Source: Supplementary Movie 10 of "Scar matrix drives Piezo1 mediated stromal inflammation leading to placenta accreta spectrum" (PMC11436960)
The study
The authors culture endometrial stromal fibroblasts from human patients on gels imitating either normal endometrium or a caesarean uterine scar, decidualize them with cAMP and a progestin, and test how the matrix affects the cells and their interaction with invading trophoblasts.

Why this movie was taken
It belongs to an experiment in which calcium and traction force were measured in the same single cells. Decidualized fibroblasts sit on a soft, collagen I-coated polyacrylamide gel (about 6 kPa) containing fluorescent beads for traction measurement; no traction map is shown here. Green is a calcium indicator, brighter when cytosolic calcium rises; probably the genetically encoded GCaMP6f, though the dye Fluo4-AM was used in some experiments. Whether these cells were previously on scar-like or normal matrix is not stated, and no drug is mentioned. Single panel, widefield live imaging, three cells in view. The printed clock runs from 0.0 to 119.2 s, about 0.4 s per distinct frame. No scale bar.

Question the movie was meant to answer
Does the calcium signal change over time in each individual cell, and if so how often, how strongly, and is it alike among cells?

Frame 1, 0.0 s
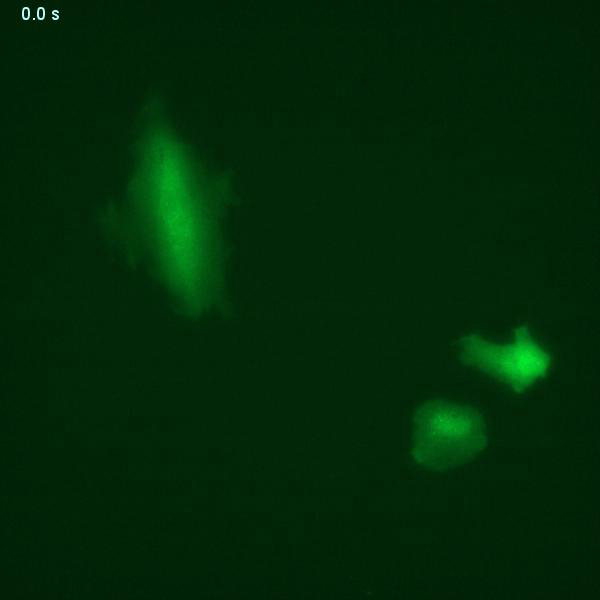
Three decidualized endometrial stromal fibroblasts sit on a soft collagen I gel, which they grip through integrins and pull on with actomyosin. In fibroblasts generally, cytosolic calcium is held near 100 nM by pumps and rises when IP3 receptors release it from the endoplasmic reticulum or when plasma-membrane channels, some of them stretch-sensitive, let it in. Calcium-calmodulin then activates myosin light chain kinase, so a calcium rise can increase contraction, and tension can in turn feed back on calcium entry. The experiment asks whether each cell runs this loop spontaneously, and how often.

The cells differ in how they have spread. The largest is a long spindle with thin, ragged lamellar edges; one smaller neighbour is compact with short processes, and the other is rounded, with its strongest signal in an off-centre patch, probably the thicker region around the nucleus. No contact is visible between them, so direct gap-junction coupling is unlikely, though secreted signals such as ATP could still link them.

All three contain measurable indicator signal, but the compact cell's greater brightness does not prove higher calcium: indicator content and cell thickness also set intensity. One frame cannot separate rest from a transient; only each cell's change against its own baseline can.

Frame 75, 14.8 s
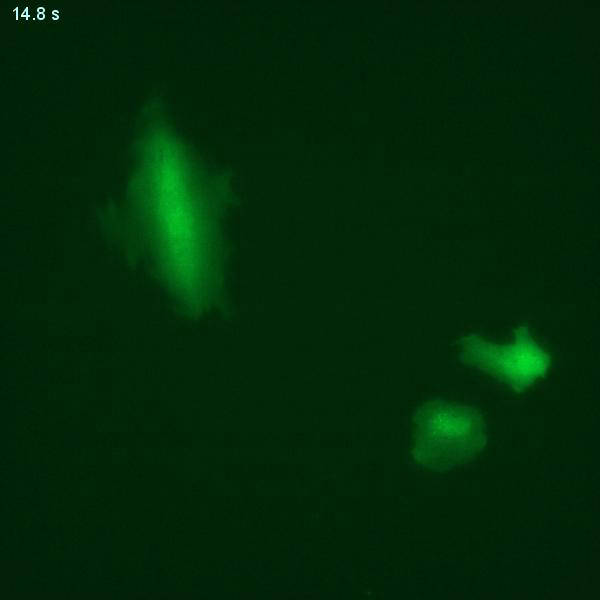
The large spindle-shaped fibroblast is slowly raising its cytosolic calcium while its compact neighbour loses a little. The spindle cell's indicator signal changes little at first, then climbs over roughly the second half of these 15 s, ending about 12% up. The compact cell dims by about 6% and the rounded one by at most 2%. These opposite directions argue against a lamp change, and the spindle cell's unchanged outline against it simply thickening.

The rise is not even. The thin side lamella facing the neighbours has gained about 25%, the mid-body about 15%, and the lower body and lower end only about 9%. Calcium is therefore probably entering or being released first near that lamella, where a thin layer of cytoplasm under a large membrane area would also fill fastest. In other fibroblasts, regenerative IP3-receptor release usually lifts calcium much faster than this, so influx or low-level store release slightly outpacing the pumps is more likely; it could also be the foot of a larger transient. The frames cannot tell store from channel.

The cell's edges have not retracted, so any added myosin pull is too small or too delayed to see without the bead data. Because the neighbours do not rise with it, a shared secreted trigger has no support so far.

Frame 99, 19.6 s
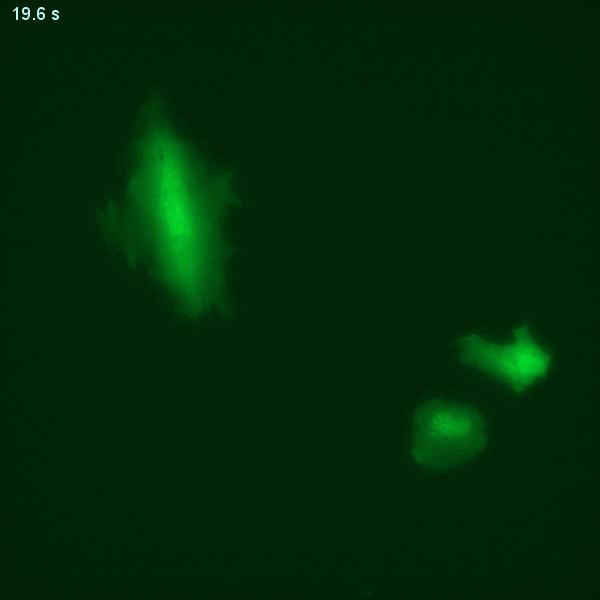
The spindle-shaped fibroblast is still letting calcium into its cytosol faster than its pumps remove it. Its indicator signal keeps climbing in small steps, by about 14% in these 5 s, without a sudden upstroke, and is now the highest so far. The two neighbours change by no more than about 2%, so the rise remains essentially private to this cell.

The gain is larger in the mid-body and side lamellae, about 15 to 19%, than in the lower body and the cell's ends, about 9 to 12%, so the ends are still lagging. Thickness alone cannot explain the mid-body's lead: a thicker region is brighter throughout, but its signal should rise by the same fraction. More probably calcium is higher there, or the nucleus contributes indicator that responds more strongly than the cytoplasm above and below it. That need not make the middle a release site, because the side lamella facing the neighbours began to rise at least as early.

A climb now lasting some 10 s favours sustained influx or repeated small store releases over one regenerative burst, though a slow ramp toward a larger transient remains possible. Myosin light chain kinase could respond within seconds, yet the cell's edges hold their positions; on firm adhesions, tension could rise without visible shortening.

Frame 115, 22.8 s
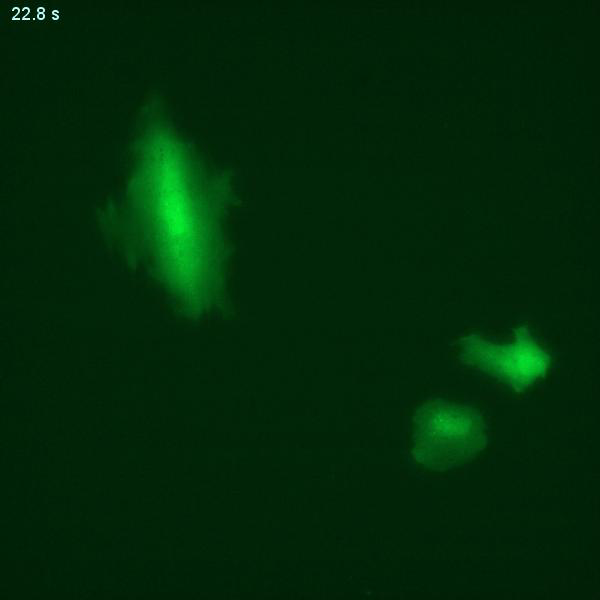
The spindle-shaped fibroblast is still gaining cytosolic calcium, and its pumps have not yet caught up. Its indicator signal rises by about 13% in these 3 s to a new high, with no sign of a plateau, while its neighbours change by about 1% or less.

The rise is now reaching the cell's long ends. The lower end gains about 16%, while the side lamella that led the climb gains only about 7%. Half of the rise is reached at about 20 s in that lamella but not until about 24 to 25 s at the ends. No sharp front can be followed, so this looks like a slow gradient: calcium, or the signal that admits it, spreads and equilibrates along the cell over several seconds. That is too gradual for a regenerative wave of the kind many cells show.

The elongated mid-body zone, probably over the nucleus, remains brightest; calcium diffusing through nuclear pores could contribute if the indicator enters the nucleus. Moderate calcium sensitizes IP3 receptors in many cells, so the climb could either tip into regenerative release or level off as the plasma-membrane and ER pumps speed up; neither has happened yet. If the indicator is GCaMP6f, its cooperative calcium binding would make even a steady rise look steeper. The cell's margins remain in place.

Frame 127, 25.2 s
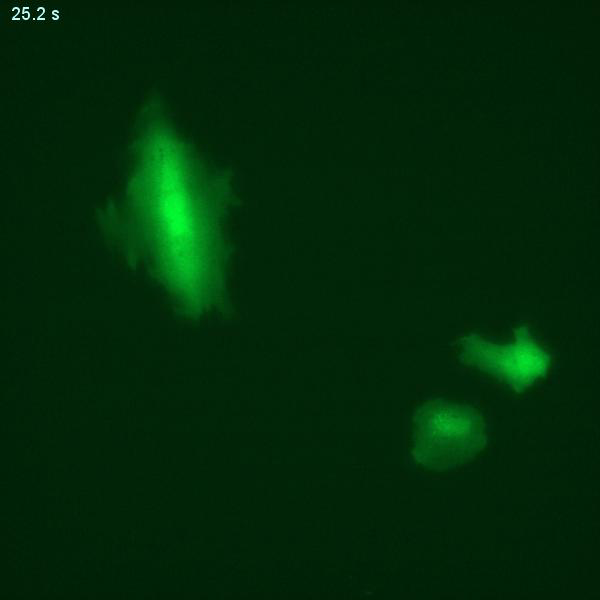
The spindle-shaped fibroblast is still accumulating cytosolic calcium, so entry or store release continues to exceed removal. Its signal rises in small increments over these 2.4 s to another high, with no sudden upstroke or plateau. The lower half of the cell body and the lamellae brighten along with the middle, which supports a cell-wide rise. The two neighbours show no comparable gain.

The mid-body now nears the display's maximum, so further gains there may be hidden and an apparent levelling-off should be checked in the dimmer cytoplasm. Tiny dark spots near the upper end of the cell body stay in place; they are probably vesicles or other organelles that exclude the indicator.

Each added increment of calcium should load more calmodulin, and probably activate more myosin light chain kinase. The margins nevertheless hold, so any extra tension is not producing visible shortening.

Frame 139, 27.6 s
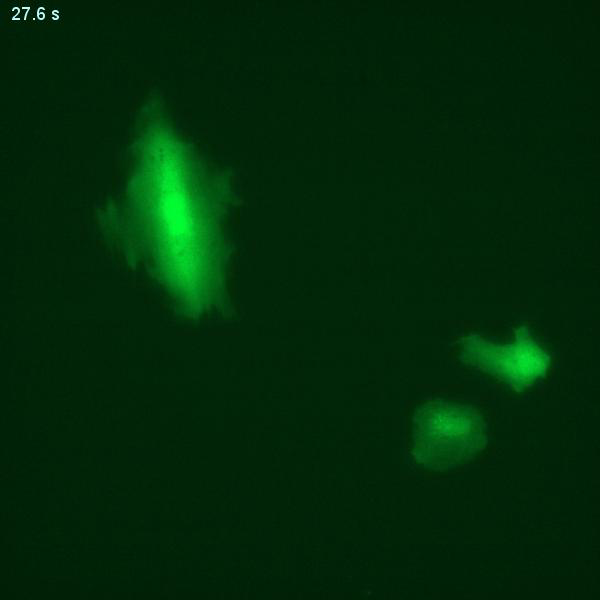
The spindle-shaped fibroblast is still gaining cytosolic calcium, so roughly 20 s into the climb its pumps have not balanced supply. The cell body and lamellae brighten a little further over these 2.4 s, in small steps and without an upstroke. A regenerative burst has therefore still not appeared, and sustained entry or repeated small releases remain the better explanation. Both neighbours stay near their baselines.

The brightest mid-body zone now stands out as a compact oval with a fairly distinct lower border. That shape fits a nucleus containing calcium-bound indicator better than a gradual thickening of the cell, although display saturation can also sharpen such an edge. If it is the nucleus, calcium is probably reaching it through the pores, where in other cells it can influence calcium-dependent transcription.

The margins and the small indicator-excluding spots keep their positions, so the cytoplasm is not visibly being drawn inward; any extra myosin tension is still being held by the adhesions.

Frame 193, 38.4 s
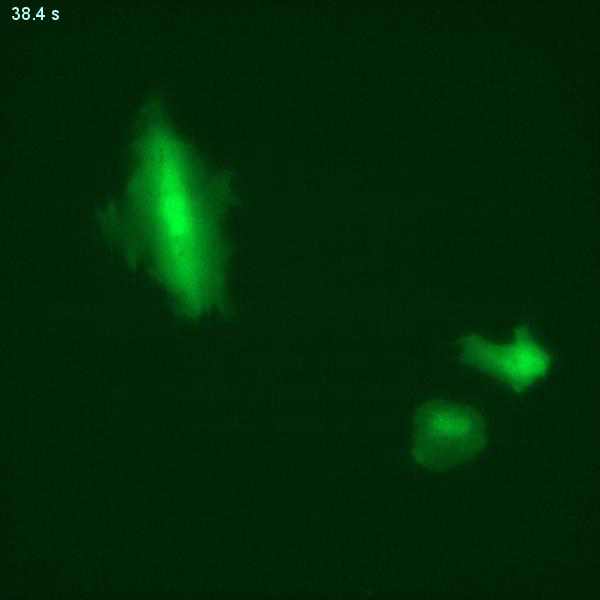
The spindle-shaped fibroblast has passed its calcium peak, and its pumps now remove calcium faster than it arrives. Its signal rises slightly further, tops out at about 31 to 32 s at roughly 1.5 times its level at 8 s or so earlier in the climb, then fades through the cell body and lamellae to below its level at 27.6 s. The compact neighbour does the reverse: its signal creeps up by about 5%, and in its process by about 10%. Bleaching or lamp drift therefore cannot explain the spindle cell's fall, and the compact cell may be starting a slow calcium gain of its own.

The spindle cell's earlier climb was the rising phase of a slow, rounded transient, not the foot of a fast spike. The rise started at one side, but the fall is nearly simultaneous everywhere, as expected if pumps throughout the cell clear calcium together once supply fades. Probably entry or store release weakened while SERCA and plasma-membrane pumps, which higher calcium stimulates, caught up; IP3-receptor inactivation by calcium is another possibility.

The oval mid-body zone stays bright while cytoplasm around it dims. The zone is near the display's maximum, so saturation could hide an equal fall; slower nuclear clearance is possible but not needed. The margins have not retracted or relaxed visibly.

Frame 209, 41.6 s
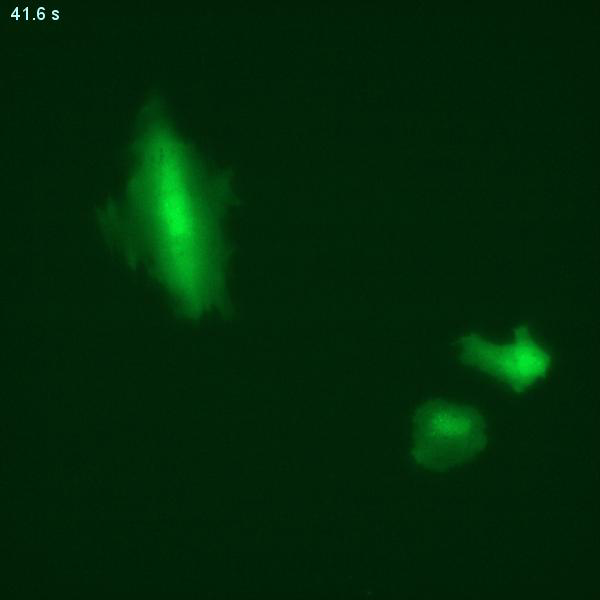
The spindle-shaped fibroblast is still clearing calcium from its cytosol, so pumping continues to outrun entry and release. Its signal fades by about 10% over these 3 s through the cell body and lamellae, with no rebound and no front sweeping from one end. The compact neighbour meanwhile creeps up by about 2%, continuing its slow gain, and the rounded one holds. A decline lasting many seconds fits extrusion working against some remaining supply; GCaMP6f usually releases calcium within about a second or less, so indicator lag alone is unlikely to set this pace.

The oval mid-body zone has now dimmed too, and its lower border blends more into the cytoplasm. The cytoplasm is about as bright as it was at 22.8 s on the way up, and so is the oval. Its earlier persistence therefore probably reflected display saturation rather than calcium being held in the nucleus.

Less calcium-calmodulin should let myosin light chain kinase activity fall, yet the margins neither spread nor retract. Any loss of tension would need the bead data to detect.

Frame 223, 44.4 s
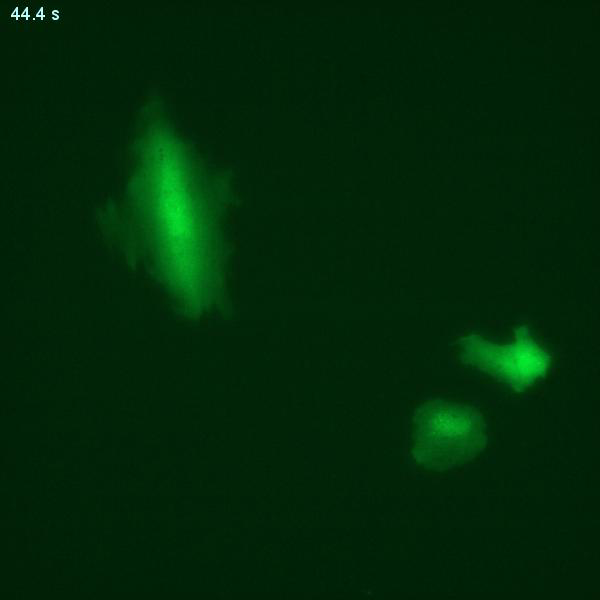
The spindle-shaped fibroblast keeps lowering its cytosolic calcium, now more than 10 s past its peak, with no second release interrupting the recovery. Its signal slips down in small steps over these 3 s, in the cell body and the thin lamellae alike, while both neighbours hold steady.

The mid-body zone now falls along with the cytoplasm and sits clearly below the display's maximum, which strengthens the view that saturation, not trapped nuclear calcium, kept it bright earlier. Any nuclear calcium is therefore probably equilibrating with the cytosol at about the pace of the decline.

A fall this gradual, after a similarly gradual climb, suggests that supply is being withdrawn slowly rather than switched off: SERCA and plasma-membrane pumps can usually clear a brief release faster than this. Waning channel entry or falling IP3 would both fit. The cell's margins stay put, so relaxation, if any, is not visible as a shape change.

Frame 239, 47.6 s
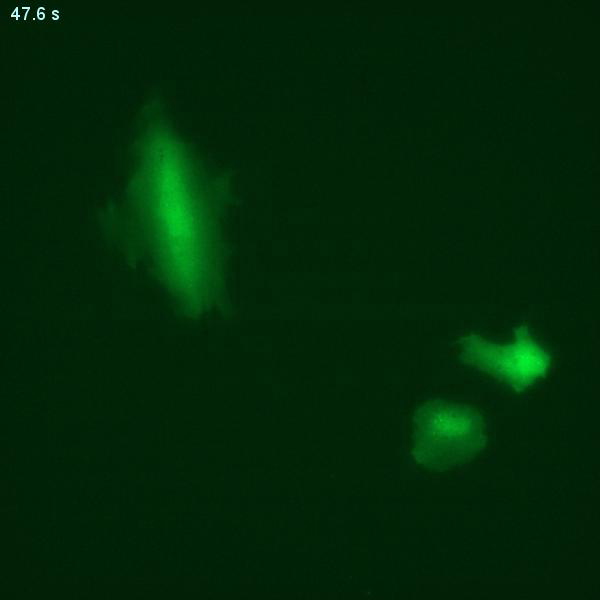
The spindle-shaped fibroblast continues to bring its cytosolic calcium down, about 16 s past the peak, with removal still ahead of supply. Its signal fades steadily over these 3 s through the mid-body, cell ends and lamellae, without a pause or rebound, and is probably heading back toward its own baseline.

The compact neighbour now stands about 13% above its low point near 15 s, having crept up while the spindle cell rose and then while it fell. A gain this small could be a slow calcium rise of its own; because it runs on through the spindle cell's recovery, the two cells are not following one common signal here. The rounded cell has gained about 6% since its own low, too little to interpret firmly.

Waning supply is not the only explanation for the spindle cell's slow tail. In other cells, mitochondria take up calcium during a rise and release it slowly afterward, and the indicator itself buffers calcium, so both could prolong the recovery. The frames cannot separate these from fading entry or IP3. This cell has produced one large, slow transient; its repeat time needs a second rise. The margins still hold their positions.

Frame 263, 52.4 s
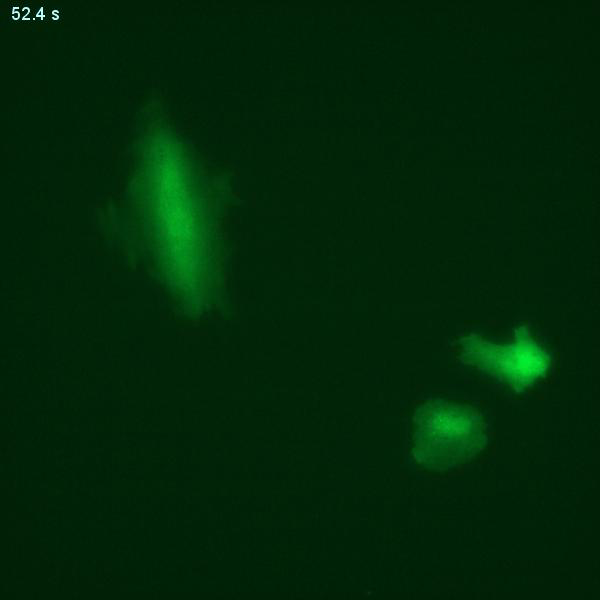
The spindle-shaped fibroblast is still drawing its cytosolic calcium down, now about 20 s past the peak, and nothing has restarted supply. Its signal fades in small steps over these 5 s, in the mid-body, ends and lamellae together, while both neighbours stay close to their own levels.

The fall has now lasted about as long as the climb did. A brief burst of release usually gives a fast rise and a slower, decaying tail; this more even shape suggests that the supply itself swelled and waned, with the pumps tracking it. A slow change in IP3 or in channel opening would do this, and the frames cannot choose between them.

Calcium leaving the cytosol is probably going partly outside and partly back into the ER through SERCA, and that refilling would help prepare any later release. No new rise has begun, so there is still no interval to measure, and the cell's margins remain in place.

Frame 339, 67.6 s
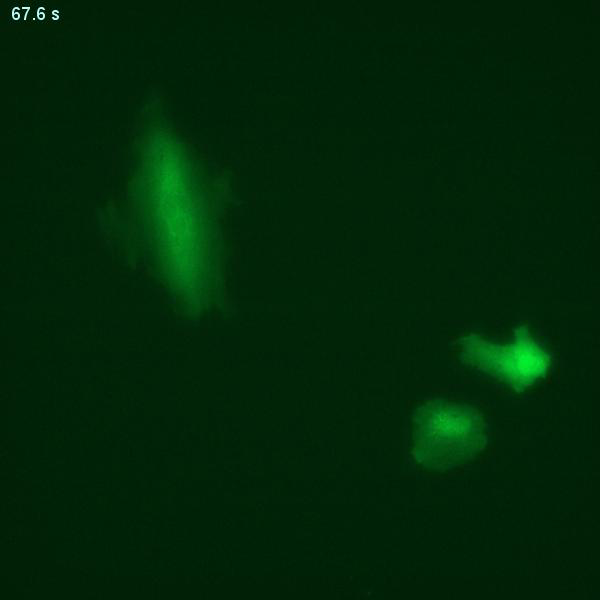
The spindle-shaped fibroblast is settling toward a low cytosolic calcium level, with supply and removal now nearly balanced. Its signal drops mainly during the first several seconds of this interval, then flattens into a trough at about 66 s, and no clear second rise has begun. Slowing is expected because the pumps lose drive as calcium falls.

The compact neighbour behaves differently. Its slow gain crests at about 58 s, some 17% above its low near 15 s, and begins to ease back. Its crest thus comes about 27 s after the spindle cell's, while that cell is near its trough. This is probably a weak, very slow calcium rise of the compact cell's own, since neither a lamp change nor the spindle cell's light would give it this timing. The rounded cell shows a still smaller crest, about 7%, at about 55 s, which slight refocusing could also produce.

As the glare subsides, a faint oval rim appears in the spindle cell's mid-body, with an interior no brighter than the cytoplasm around it. It is probably the nuclear border, outlined by perinuclear cytoplasm or ER-rich membrane. At this low calcium the nuclear zone is only as bright as the cytoplasm toward the upper end, whereas near the peak it was clearly brighter, so the nuclear signal probably responds more strongly, not merely through greater thickness. The margins fade without retracting.

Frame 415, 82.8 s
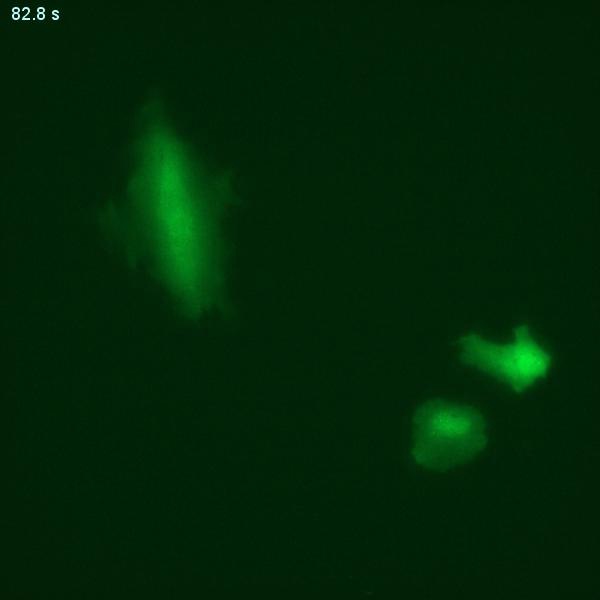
The spindle-shaped fibroblast has stopped losing calcium and is probably starting to gain it again, as supply edges past the pumps. Its signal creeps up from about 68 s, very slowly at first, and is now about 9% higher, still far below the earlier peak. Over the same interval the compact neighbour gives back about 4%, reaching a low near 78 s, and the rounded cell stays within a few percent. A brighter lamp therefore cannot explain the spindle cell's gain, and the compact cell's weak rise has at least partly recovered.

The spindle cell's first transient took about a minute from its early climb to this trough. The new gain begins as gently as the first, and is about twice as strong in the mid-body and the side lamella facing the neighbours as in the lower body. That would fit a slow cycle in which the ER refills and entry or IP3-driven release builds again, but a small fluctuation around baseline remains possible until it grows. Because both onsets are so gradual, and the first was already under way when recording began, their spacing cannot yet be dated well.

The faint oval rim is harder to see as the mid-body brightens, consistent with signal from cytoplasm over the nucleus masking its border. The margins hold their positions.

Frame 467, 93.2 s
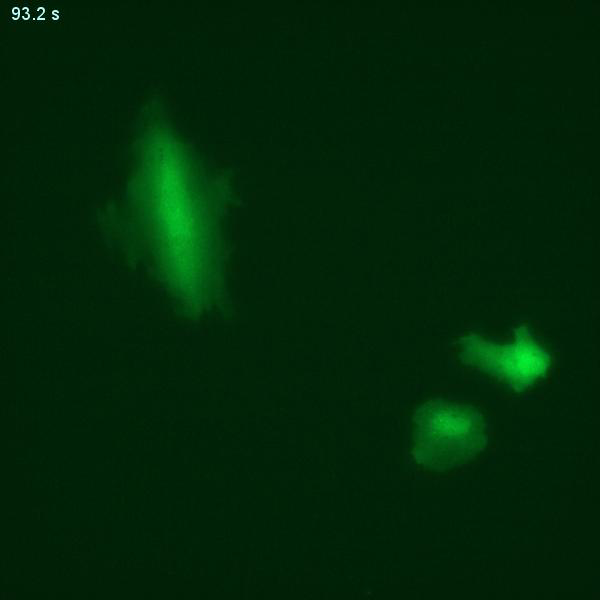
The spindle-shaped fibroblast is still taking calcium into its cytosol slightly faster than it removes it, so the gain seen at 82.8 s was probably the start of a second transient rather than a passing fluctuation. Its signal rises by about 15% over these 10 s without a sudden upstroke. The neighbours gain only about 2 to 3%.

The order within the cell repeats that of the first climb. The side lamella facing the neighbours leads with a gain of almost 30%, the mid-body gains about 20%, and the lower body and both ends about 11 to 15%. A start at the same place twice suggests a fixed local feature, such as clustered channels, active adhesions or a sensitive patch of ER, although a thin lamella with much membrane for its volume would also fill first.

The cell is now at about the level it had at 16 s during the first climb, so this rise is not evidently weaker; it is at an earlier stage than the slow foot suggests. The small indicator-excluding spots near the upper end reappear where they were during the first rise, so these probable organelles have not moved appreciably. Slight refocusing may also sharpen them. The margins hold.

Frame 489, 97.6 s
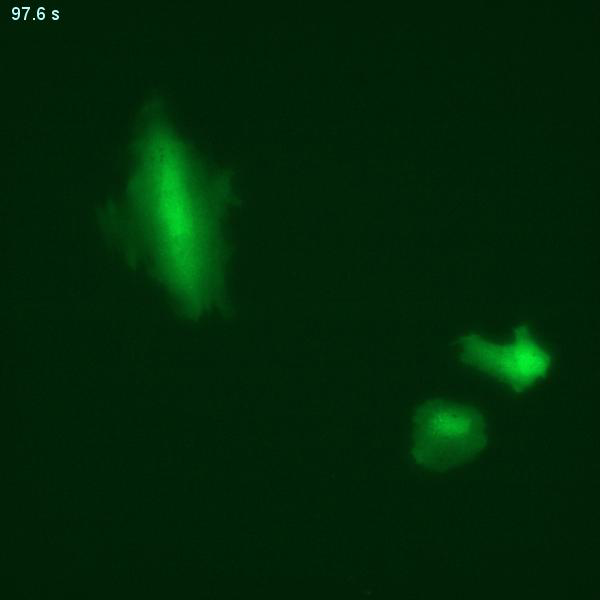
The spindle-shaped fibroblast is now clearly in a second calcium rise, with supply still outpacing the pumps. Its signal climbs by about 14% in these 4 s, a quicker pace than over the previous 10 s. Calcium sensitizing IP3 receptors to further release could steepen it, as could GCaMP6f's cooperative binding. The mid-body and side lamellae again gain more than the lower body and ends.

The compact neighbour is rising too, by about 4%, and by about 7% in its process, which points toward the spindle cell. This is the first stretch in which both cells steepen together. A secreted signal such as ATP, or strain carried through the shared gel, could link them, but so could chance, because the compact cell's previous crest fell near the spindle cell's trough. The rounded cell gains about 2%, within what slight refocusing might give.

The spindle cell's oval mid-body zone and its lower border are re-emerging while still below the display's maximum. Saturation therefore cannot fully create that edge; it is probably the nuclear boundary, with calcium-bound indicator inside or in thicker cytoplasm around it. The margins have not retracted, so any renewed myosin pull still produces no visible shortening.

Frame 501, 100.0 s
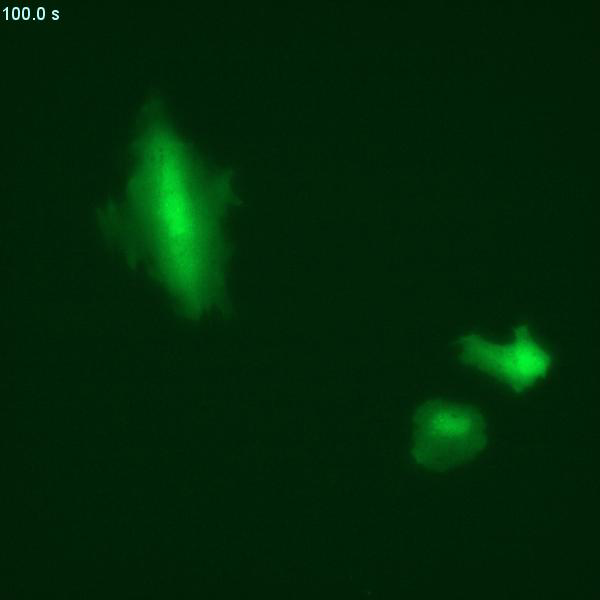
The spindle-shaped fibroblast keeps raising its cytosolic calcium in the second transient, with entry or release still ahead of the pumps. Its signal gains about 13% over these 2.4 s through the mid-body, lower cell body and lamellae, with no jump. The compact neighbour rises by a further 3%, still in step with it, while the rounded cell holds.

The mid-body and the cytoplasm below it now stand almost exactly where they stood at 22.8 s, so this climb repeats the first after about 77 s. The similar course suggests that the same slow machinery drives both events, with no sign so far of weaker entry or poorly refilled stores. A slow start followed by a faster climb would fit calcium feeding back on its own release once it passes a certain level, although the indicator's cooperative binding could give the same shape. The peak is still needed to compare amplitudes.

The lamellar tips and the small indicator-excluding spots stay in place, so the cell is again loading calcium without visible shortening.

